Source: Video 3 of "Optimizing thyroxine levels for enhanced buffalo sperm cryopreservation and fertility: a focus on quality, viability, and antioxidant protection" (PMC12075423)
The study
The authors add the thyroid hormone thyroxine (T4, from levothyroxine tablets) at different concentrations to a Tris–egg yolk semen extender. They pool ejaculates from Italian buffalo bulls, dilute them to 80 million sperm/mL, chill them at 4°C for 4 h (equilibration), freeze them in straws and thaw them at 37°C, then test sperm quality and fertility.

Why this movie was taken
It is one of five motility clips, one per extender (0, 0.25, 0.5, 0.75 and 1 µg/dL T4). The caption gives 0.75 for this one. For motility analysis, 5 µL of semen was placed in a Makler chamber pre-warmed to 37°C and examined with a computer-assisted sperm analysis system. It is a single-panel light microscopy view, with no fluorescent marker described and no label or clock in the frames shown. The caption does not say whether the semen is equilibrated or frozen–thawed. Frame interval, magnification and scale are not stated (192 frames, 800 × 600 pixels).

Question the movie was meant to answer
How do sperm move in semen extended with this concentration of thyroxine; what share of them move, how fast, and along what kind of paths?

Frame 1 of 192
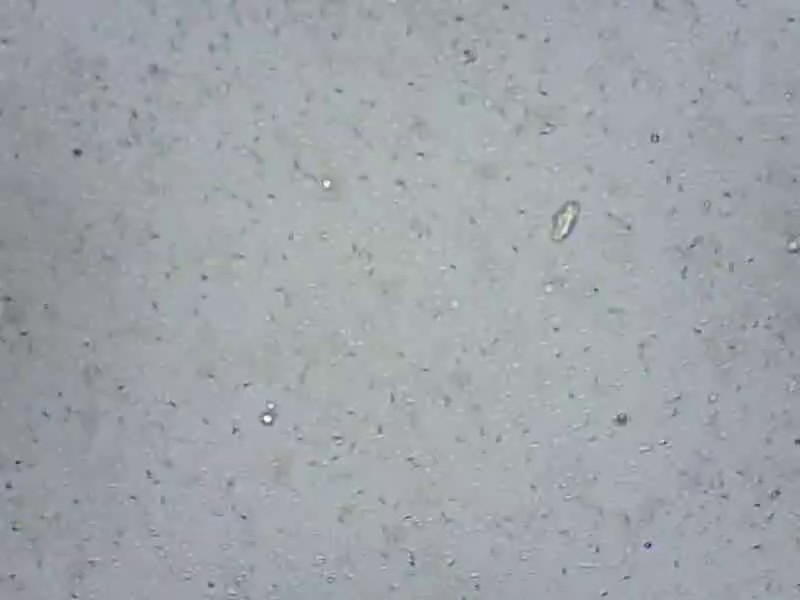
Hundreds of buffalo sperm are suspended in a thin layer of Tris-egg yolk extender containing thyroxine, spread singly with no obvious large clumps. Each sperm has a flattened head carrying condensed DNA, a midpiece wrapped in mitochondria, and a flagellum. Dynein motors slide the flagellum's microtubules using ATP from mitochondrial respiration and glycolysis, and the resulting bending wave drives the cell forward. At this magnification the heads appear as small flecks, dark or bright probably according to their depth and tilt, while most tails are too thin to resolve. The larger round bodies may be yolk globules, bubbles or other cells, and the big elongated refractile body is probably a crystal or debris; if they stay put, they can serve as landmarks.

Chilling and freezing are known to damage sperm membranes and mitochondria, partly through oxidation, and yolk lipoproteins help protect the membranes. Because mature sperm are largely transcriptionally silent, any thyroxine effect would probably be nongenomic, acting on metabolism, signalling or oxidative balance. Motility reads out the combined result.

The heads point in many directions, so no common swimming direction is evident. One still cannot separate live swimmers from immotile cells; displacement relative to the landmarks must do that. Only comparison with the other extenders could reveal a thyroxine effect.

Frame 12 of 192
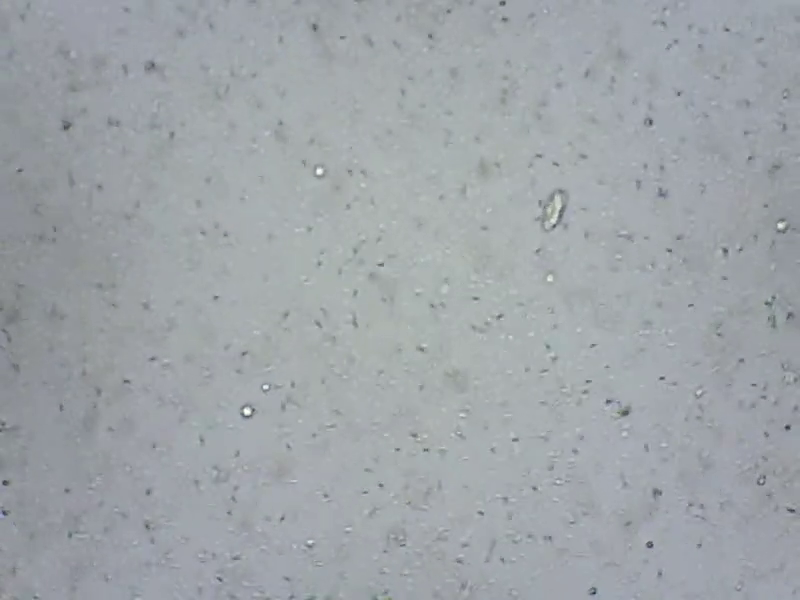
Many of the sperm are swimming under their own flagellar power. Nearly three in five dark heads have no counterpart within about a head's length one frame later, while the crystal-like body shifts by less than its own length over the whole interval. Passive flow would carry neighbours together and keep their pattern, and a focus change should have altered the landmarks more, so dynein-driven beating is the best explanation. These cells therefore probably still have enough ATP and working axonemes.

The landmarks are not fixed, as I had hoped: most creep the same general way, so the fluid is drifting slowly. They also move unequally, and two neighbouring round bodies separate. Flow differing with depth could do this, or jostling by passing sperm, whose beating stirs the fluid.

Not every cell swims off. About three in ten head signals can be followed for five frames or more, mostly sliding slowly with the landmarks. This minority is probably immotile or weakly beating sperm carried by the fluid, with a few droplets among them. Without a frame interval or scale no speed can be given, and the swimmers' paths cannot be followed.

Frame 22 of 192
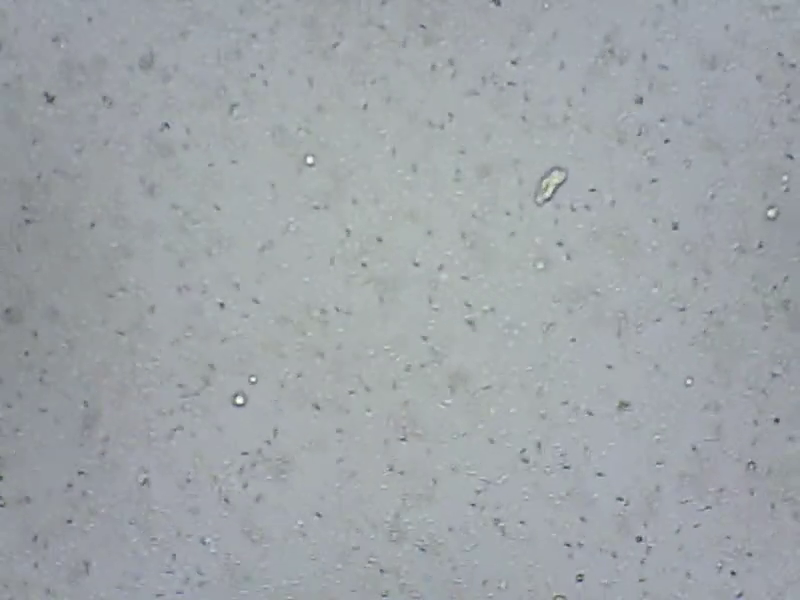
The sperm remain vigorously active, and their beating probably also stirs the extender around them. The crystal-like body turns steadily away from its original angle, then swings partly back. The two neighbouring round bodies, which had separated, gradually close up again. Depth-dependent flow alone would more likely keep turning or separating them one way, so these reversals favour jostling by flagella and colliding heads, though unsteady flow remains possible. The body is much larger than a sperm head, so Brownian motion is a weak explanation.

A slow common drift continues beneath this, faster for some particles, so depth differences may still contribute.

The head pattern changes even between closely spaced frames, with no common heading, which fits sustained dynein-driven swimming. My earlier reading needs one caution: a flattened bull sperm head changes contrast as it rolls, so some apparent replacement may be flicker rather than travel, leaving the motile share unresolved.

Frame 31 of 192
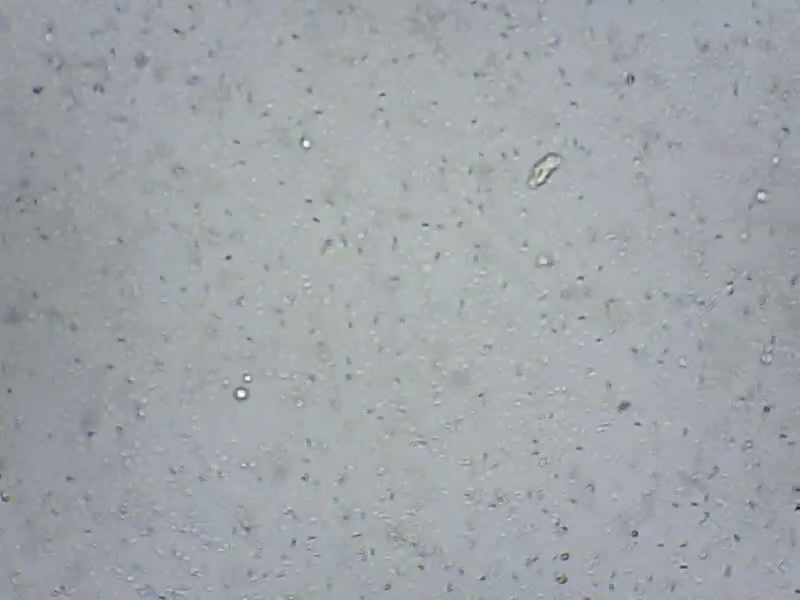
The sperm keep swimming vigorously, and this interval gives a firmer background against which to judge them. One small dark clump stays in place, probably stuck to the chamber glass, so most of the creep is real fluid movement rather than a shifting stage. Its outline lengthens and then becomes compact again, perhaps as sperm press against or pass beside it.

Two compact dark bodies nearby remain dark and recognisable throughout, creeping only slightly. They could be immotile sperm, round cells or droplets; either way, passive bodies can be followed. Most surrounding heads cannot be matched even between consecutive frames, which supports rapid flagellar propulsion, although head rolling still adds flicker.

The neighbouring round bodies draw closer as their shared axis turns, and the crystal-like body tilts further. Uneven flow or local stirring by flagella could cause this. The continued approach weakens the case I made from reversals, because flow differences could sustain it. The motile fraction and path shapes remain unresolved.

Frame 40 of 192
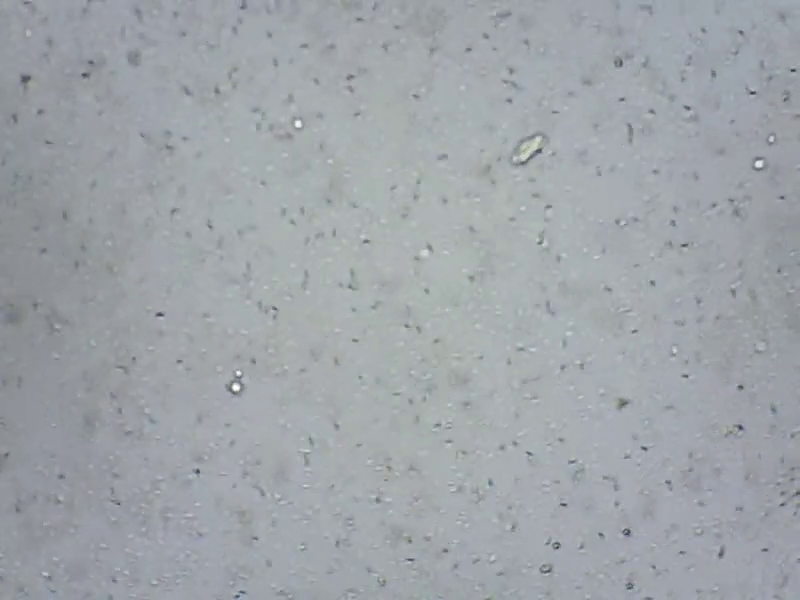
The sperm keep swimming with no sign of tiring. Their heads rearrange between neighbouring frames, while the passive bodies among them remain traceable, so ATP supply and dynein-driven beating are apparently holding up over this short stretch.

The extender still drifts past the stuck clump, which barely moves, and it carries bodies in the same general direction at different rates. One round body near the edge of the view outpaces its smaller neighbour and closes on it, as expected if they lie in faster and slower layers. The two compact dark bodies move with this drift and spread slightly apart, so they show no clear propulsion of their own.

The crystal-like body tilts further, then swings partly back within the last step. That quick reversal restores some support for jostling by flagella or heads, since steady shear would less readily produce it, though tumbling in depth could mimic it. The motile share and path shapes remain unresolved.

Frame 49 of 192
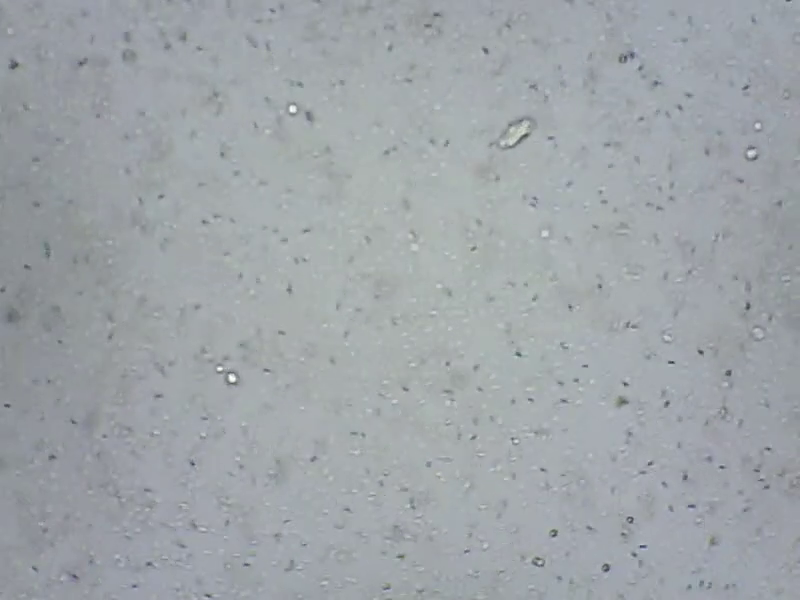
The sperm keep swimming without visible loss of vigour: their heads still cannot be matched from one moment to the next, while slow passive bodies among them can be followed throughout. Flagellar ATP supply therefore probably holds, although the interval is too short to test endurance.

The extender still flows past the stuck clump, carrying other bodies the same general way at unequal rates. A dark body near the lower edge moves steadily and outpaces its neighbours, so faster fluid is a better explanation than erratic pushing. In the pair of touching or nearly touching round bodies, the smaller swings progressively around the larger and begins to separate, which also favours shear. The crystal-like body, however, wobbles as it drifts, so jostling by sperm may add to that flow.

The two compact dark bodies spread slightly, mostly early, then hold their spacing, still without sign of self-propulsion. Dark flecks around a drifting, irregular particle keep changing; sperm are probably touching or passing it, but lasting attachment cannot be shown.

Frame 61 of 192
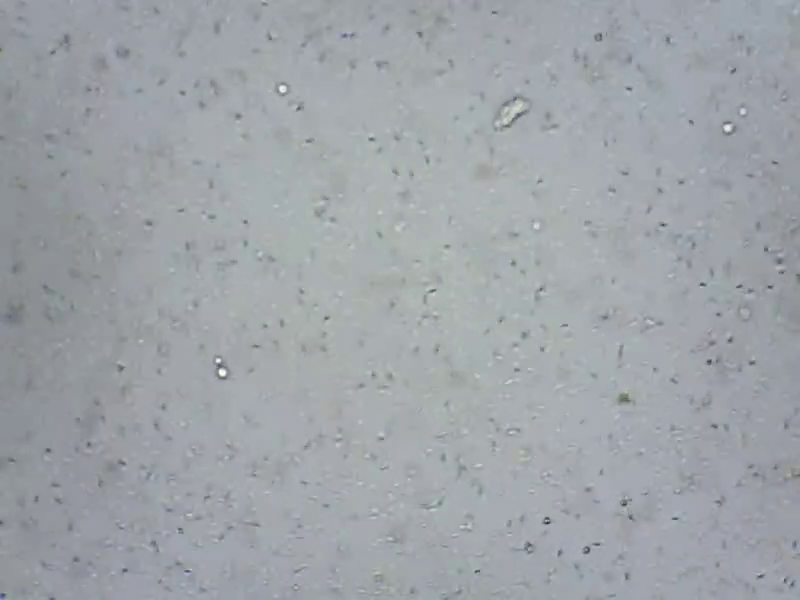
The sperm keep swimming hard, and the passive bodies now show how far they outrun the drift. Between sampled moments a drifting droplet-like body creeps by less than its own width, yet most heads have moved or changed too much to match, so many sperm probably cover much of the gap to their neighbours in that time. Drift alone cannot explain this, though head rolling still adds flicker.

The extender flows steadily past the stuck clump. Several bodies travel one and a half to three times as far as the slow pair of round bodies, as expected if fluid near mid-depth outruns fluid near the glass. That pair keeps turning about itself but has drawn closer again, so the separation I noted was not lasting. The crystal-like body steepens then tilts back, again consistent with flagellar jostling.

Late on, one compact dark body has a short streak beside it, probably a sperm touching or passing; the body itself simply drifts. The motile share and path shapes remain unresolved.

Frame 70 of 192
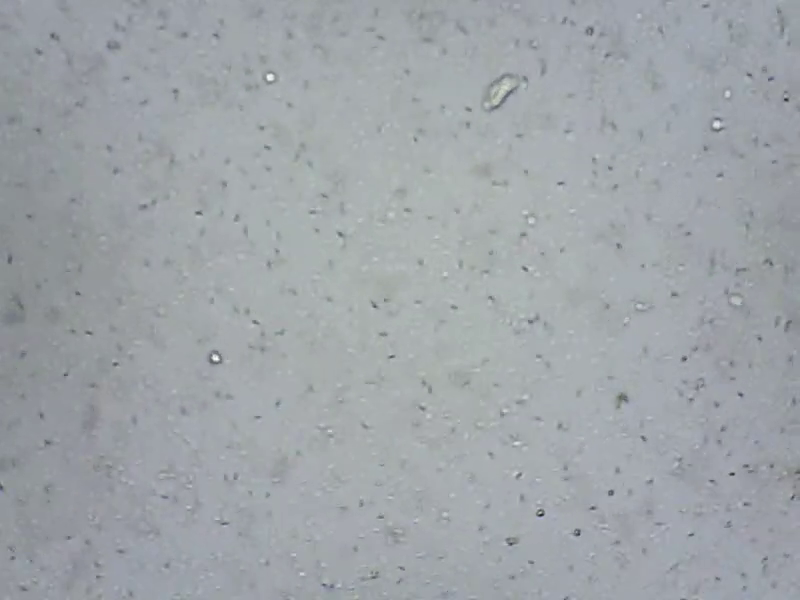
The sperm keep swimming vigorously: their heads still reshuffle between closely spaced frames, while the passive bodies shift only gradually along the drift. Sustained flagellar beating remains the best explanation, and nothing suggests that ATP supply is failing.

The pair of round bodies has now become one outline. The larger closed on the smaller until they overlapped, and the smaller can no longer be made out. If they lie at different depths, one has probably slid across the other, which would support layered flow; fusion of two droplets is also possible. Another pair, by contrast, separates as its smaller member runs ahead. The stuck clump barely moves, though its outline changes, perhaps as sperm pass it.

One dark, roughly head-sized body to its side can be followed throughout. It creeps slowly, more sideways than its droplet-like neighbour, so it could be an immotile or sluggish sperm, or another particle in a different fluid layer. The motile share remains unresolved.

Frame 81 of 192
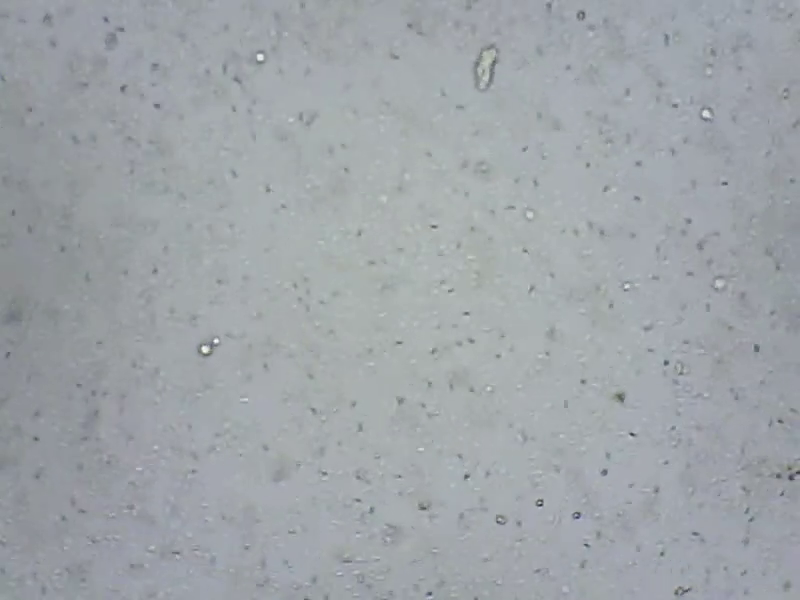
The sperm keep swimming, their heads still reshuffling too fast to match, while the extender carries passive bodies slowly past the stuck clump. Flagellar beating therefore shows no sign of failing.

The pair of round bodies answers the question I left open. After several moments as one outline, a small bright body emerges from the larger one's edge and moves clear of it. This is most simply the hidden smaller member, so the two slid past each other at different depths and fusion is unlikely. The crystal-like body also turns mainly one way as it drifts, becoming nearly upright. Both behaviours fit shear between fluid layers, so jostling by sperm need not be a large contributor here.

The dark, roughly head-sized body keeps creeping mainly sideways while its droplet-like neighbour, moving more along the drift, closes about half the gap. It shows no clear propulsion and may be an immotile sperm, but without a visible tail it could equally be a particle.

At the edge of the view a group of head-sized flecks on faint material drifts in with the flow. The flecks could be sperm stuck to debris, or cells passing it.

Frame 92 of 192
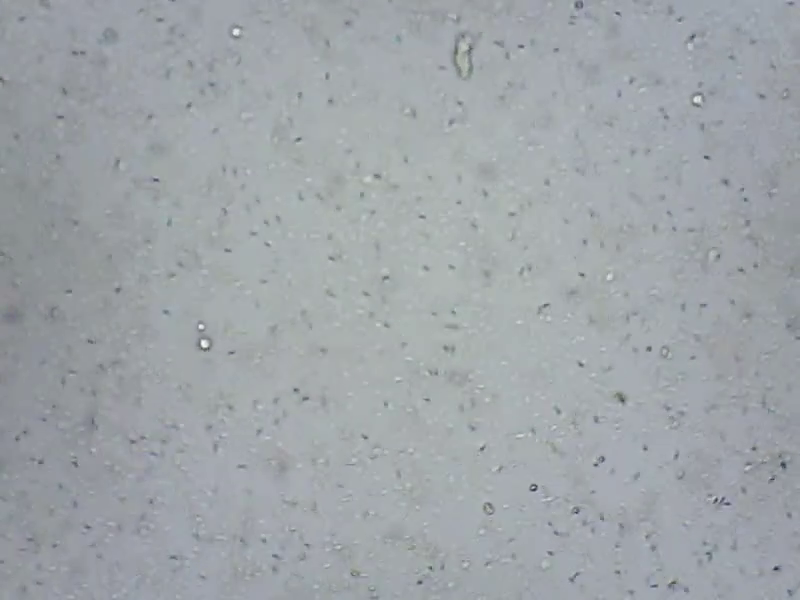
The sperm keep swimming without visible loss of vigour: most heads still cannot be matched across short gaps, while passive bodies creep along traceable paths past the stuck clump. Dynein-driven beating probably remains well supplied with ATP, though this says nothing yet about the share of cells moving.

The small round body that emerged earlier keeps going, swinging around the larger one and pulling away with the drift. This passage supports the view that the two lie in fluid layers moving at different rates. The crystal-like body holds just short of upright for most of the interval, then turns past it at the end.

The dark, roughly head-sized body and its droplet-like neighbour travel almost the same distance and direction, so both probably ride one layer passively. Near the edge, a dark spot drifts in with several head-sized flecks that keep their places around it from frame to frame, unlike the free sperm nearby. They are probably immotile sperm bound to one another or to a strand of debris; other sperm pass through and change the outline.

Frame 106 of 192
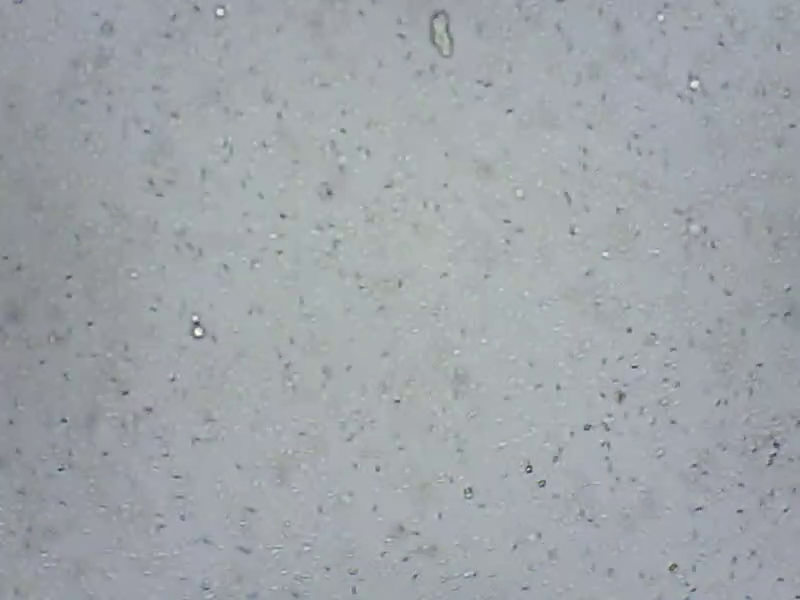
The sperm are still beating vigorously: their heads reshuffle between neighbouring moments while the passive bodies keep traceable paths, so ATP supply shows no visible decline.

The flow is sorting those passive bodies by speed. The two compact dark bodies now converge steadily, the faster closing more than half the gap while the slower creeps along. Both move the same general way past the stuck clump, without turns or bursts, so fluid layers of unequal speed explain this better than swimming. The crystal-like body rotates about 20 degrees past upright and then swings partly back, and the small round body draws slightly closer to its larger partner again. Steady shear alone would not give these reversals, so unsteady flow or flagellar stirring may contribute.

The dark, head-sized body moves ahead of its droplet-like neighbour early, then roughly keeps pace, so the two do not strictly share one layer; self-propulsion remains unproven.

The flecks near the edge still hold their places beside the dark spot as it drifts, and the group turns slowly as a whole. That fits attached, non-swimming sperm better than passing visitors.

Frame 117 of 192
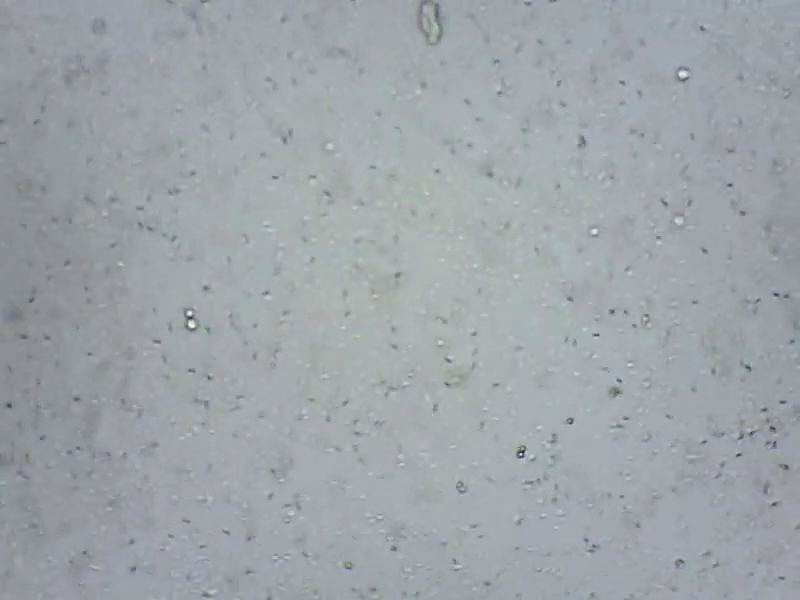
The sperm keep swimming vigorously: their heads still reshuffle across short gaps while passive bodies follow slow, traceable paths, so flagellar beating shows no visible decline.

The two compact dark bodies finish converging early, until they touch or overlap. They then drift as one unit instead of sliding straight past each other, and their shared axis turns unevenly. They may have stuck together, or the faster may still be crossing over the slower; later separation would favour crossing. Neither shows propulsion, so this is no evidence of sperm agglutination.

The clump I called stuck now creeps almost as far as the slowest droplets, so it may be only loosely held and is a weaker reference than I claimed. Slight stage movement could contribute, but unequal displacements elsewhere still require fluid shear or stirring.

The dark, head-sized body outpaces its droplet-like neighbour again, without clear self-propulsion. Near the edge the same flecks keep their order beside the drifting dark spot, and one of them has swung around it, so the group behaves as a loosely jointed cluster of attached cells or particles. The motile share remains unresolved.

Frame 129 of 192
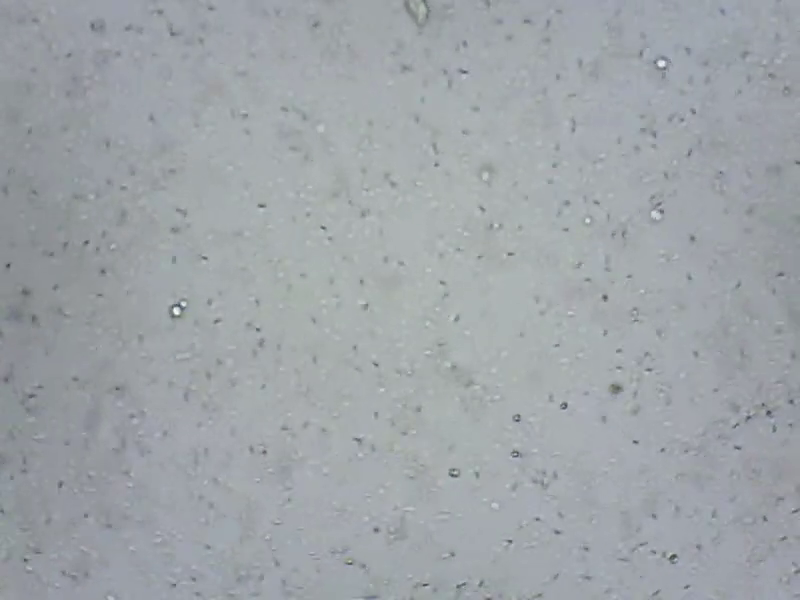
The sperm keep swimming vigorously: their heads rearrange from one moment to the next while passive bodies trace slow paths, so flagellar beating shows no obvious failure.

The two compact dark bodies come apart, so they had not stuck together lastingly. The gap opens quickly, then levels off as one runs ahead with the drift and the other shifts slightly backward before creeping on. This favours crossing at different depths, but their identities were lost during overlap, and local stirring may have contributed. The clump again barely moves. The smaller round body swings around its larger partner without leaving it.

Near the edge, head-sized flecks lie roughly end to end along a slanting line beside the dark spot, and they hold these places while the whole group drifts. Free sperm around them are replaced from frame to frame, so the flecks are probably sperm stuck along a faint strand or to each other, no longer propelling themselves. The motile share remains unresolved.

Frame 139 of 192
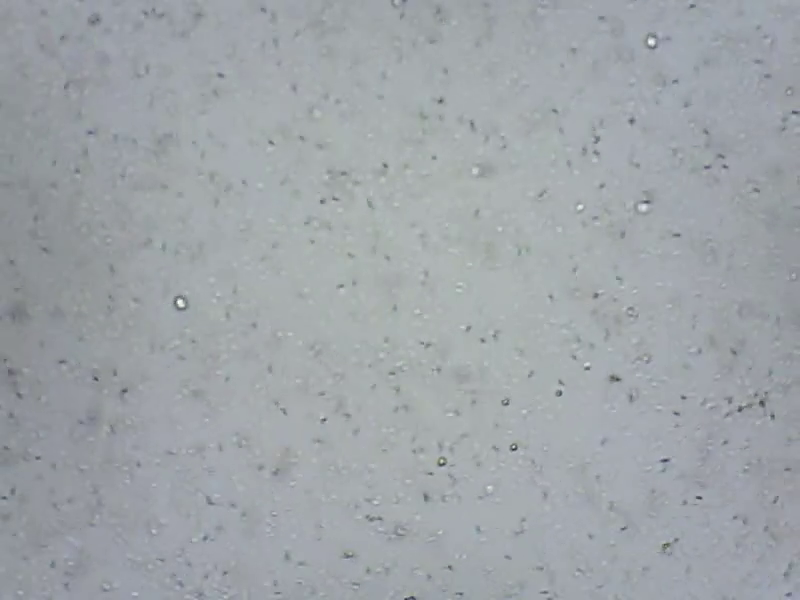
The sperm keep beating vigorously: their heads rearrange between neighbouring frames, with no visible sign of lost flagellar power. The drift has carried the crystal-like body out of view.

The smaller round body swings around its larger partner and disappears into its outline within the first part of the interval, then stays hidden. It did this earlier and re-emerged, so passing over or under is likelier than fusion. The two compact dark bodies separate quickly at first and then hold their gap while both creep on. Steady shear would keep widening it, so unsteady flow or stirring by flagella probably adds to layered drift.

The clump, which had barely moved, creeps steadily here, slightly further than one compact dark body, so it is not a fixed reference.

The slanting row near the edge drifts with the fluid as one piece, further than the clump, and its members stay in order beside the dark spot. This supports attached sperm carried on a suspended strand or in a small cluster, not cells following a mark on the glass.

